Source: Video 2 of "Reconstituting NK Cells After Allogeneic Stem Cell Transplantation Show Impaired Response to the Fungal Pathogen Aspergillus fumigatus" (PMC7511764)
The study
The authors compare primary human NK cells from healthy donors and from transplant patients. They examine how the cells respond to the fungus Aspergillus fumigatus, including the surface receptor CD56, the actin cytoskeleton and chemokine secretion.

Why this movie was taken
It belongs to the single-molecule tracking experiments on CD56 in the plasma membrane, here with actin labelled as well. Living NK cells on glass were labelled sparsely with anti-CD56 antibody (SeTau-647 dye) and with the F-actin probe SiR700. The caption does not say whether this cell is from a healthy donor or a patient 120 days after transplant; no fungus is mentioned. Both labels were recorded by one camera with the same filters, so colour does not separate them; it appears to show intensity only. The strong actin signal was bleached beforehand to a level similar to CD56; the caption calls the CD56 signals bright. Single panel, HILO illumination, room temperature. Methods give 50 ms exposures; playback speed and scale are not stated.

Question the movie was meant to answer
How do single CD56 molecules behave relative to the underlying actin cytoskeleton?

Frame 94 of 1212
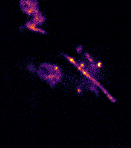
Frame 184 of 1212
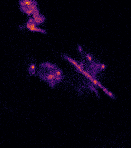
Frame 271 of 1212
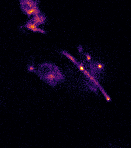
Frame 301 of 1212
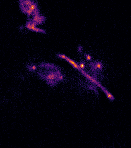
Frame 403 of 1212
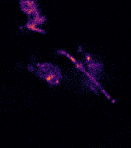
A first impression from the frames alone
One fixed address beside the swinging process is revisited by CD56 candidates throughout the movie. Seen: a compact spot stands off the shaft at nearly the same place relative to the distant stationary region at 94, 301, 450 and 484, and spots lie close to it again at 968 and 1037. The shaft meanwhile tilts, bows and fades. The notes list some of these visits, but the 450, 484 and 1037 occurrences extend the series. Inference: a glass-attached membrane foot may hold receptors briefly and also act as the mechanical hinge of the process. A single blinking dye on that foot is an alternative.

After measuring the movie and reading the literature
A short fixed stub hosts passing receptor spots
In one immune cell, the place where bright spots keep turning up beside a long process is a short, permanently visible stub whose end stays put while the process moves; some spots appear to pass between the two, but they do not gather there and it is not where the process pivots.

The movie shows a long actin-rich process of an NK cell with bright spots moving on it. The first reader saw spots returning to one place beside its upper-middle part and proposed a glass-attached foot that briefly holds receptors and serves as hinge. Everything below concerns one stub on one cell.

The recurrence is real. Stage drift is at most 0.4 pixel. Relative to the moving shaft, off-shaft spots occupy one four-pixel stretch in 44 of 404 sampled frames; each other stretch on that side has 0-5, and the mirror position none. They form 18 visits, some faint. A second recurrent stretch lies beside another visible structure on the opposite side, so the address is not unique.

Images that suppress passing spots show a short stub there throughout. Its end is stationary: when the shaft shifts by about 0.7 pixel beside it, which the shaft's far flank confirms, the stub's outer edge does not follow (-0.21 pixel, 95% -0.56 to 0.18). This supports the "foot" part of the idea, though glass and underlying cell structure cannot be told apart.

Do molecules travel between shaft and stub? Partly shown. Four of 12 linked tracks cross (4-6 of 12-20 under other settings); most do not, and linking errors are possible. A spot at the stub base accompanies 23 of 38 arrivals and departures, against 40% by chance (p about 0.02), weaker with a stricter cut (15 of 34 against 25%, p about 0.05). A single immobile dye does not fit the spread of bright positions. A stub merely lying under the shaft remains possible at about 20%.

Holding is not supported. The stub has 37 strong detections against a mean near 65 per equal shaft length, and its median stay of three sampled frames is ordinary. Twelve tracks cannot exclude a weak trap.

The hinge is not supported. Fast sideways motion is least at s=28 (25-32), while the stub joins at s=18; simulated pivots at 18 were correctly recovered. The two ends do not move in opposition.

That the spots are CD56 is inferred, since both dyes share a channel. Passive motion and continuity of membrane are untested. Video 1 cannot test the stub.

The source paper says only that CD56 moved along actin filaments and plots ensemble diffusion; Figures 7 and 8 show other experiments. Filopodia making ordinary membrane look special is established (PMC6679585), and geometry controlling residence is modelled for spines (PMC3365919). What is left is one modest new example, useful mainly as a caution: actin-marked side structures can look like receptor addresses.

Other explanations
1. One immobile blinking dye as the only cause: about 3%. Positions span more than localisation error for bright spots and 4-6 tracks cross to the shaft.
2. Stub lies under or beside the shaft and is not joined to it (crossing filament or part of the cell body): about 20%. For: its end does not follow the shaft. Against: the strip is continuous and base-spot adjacency is above chance.
3. A trap that holds CD56: about 10%. Occupancy and stay are ordinary, but with 12 tracks a weak trap is not excluded.
4. Glass-attached foot, the first reader's idea: the stationary end supports attachment to something fixed (about 75%); to the glass itself cannot be told.
5. The stub is the hinge: about 5%. Fast sideways motion is least at s=28 (95% 25-32), not at the stub (s=18); SD ratio 1.18 (1.04-1.36). Simulated pivots at 18 were recovered at 17-18. The ends do not see-saw (correlation -0.12), and the shaft itself moves about 0.7 px at the stub.
6. Spots are SiR-actin: not formally excluded; small moving spots (sigma about 1.35 px) favour single dyes.
7. Drift or repeated frames: rejected.

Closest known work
Nearest: PMC6679585 (passages opened): filopodia make membrane molecules look locally enriched although topology explains it. Same: visible geometry explains a special-looking address. Different: worm zygote, ensemble signal, no single receptor visits.
PMC5077179 (passages opened): single Myosin 10 molecules diffuse at the membrane and move in filopodia to the tip; a motor with tip confinement, whereas here there is no accumulation.
PMC3365919 (passages opened): theory that side-compartment geometry sets receptor residence; neuronal spines, no NK data.
PMC7021797 (passages opened): CD56 single-particle tracking with the same dye in 293T cells; nothing on side branches in the passages seen.
PMC7511764 (source): CD56 moves along actin structures.
PMC7358009 (passages opened): CD56 at the NK synapse, no molecule tracking in the passages seen.
Left as new: one example of repeated receptor-candidate visits to a stationary stub on an NK-cell process.

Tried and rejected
Drift and repeated frames; a single blinking dye; enrichment and long stay; hinge, with simulated positive controls. The tip-versus-shaft correlation of 0.43 is biased by selecting off-shaft points; it pointed against a fixed end and was replaced by spot-free images with shaft flanks as positive controls. Video 1: one run failed, one returned zeros through a filter mistake, the first count held duplicate sites; all discarded and redone.

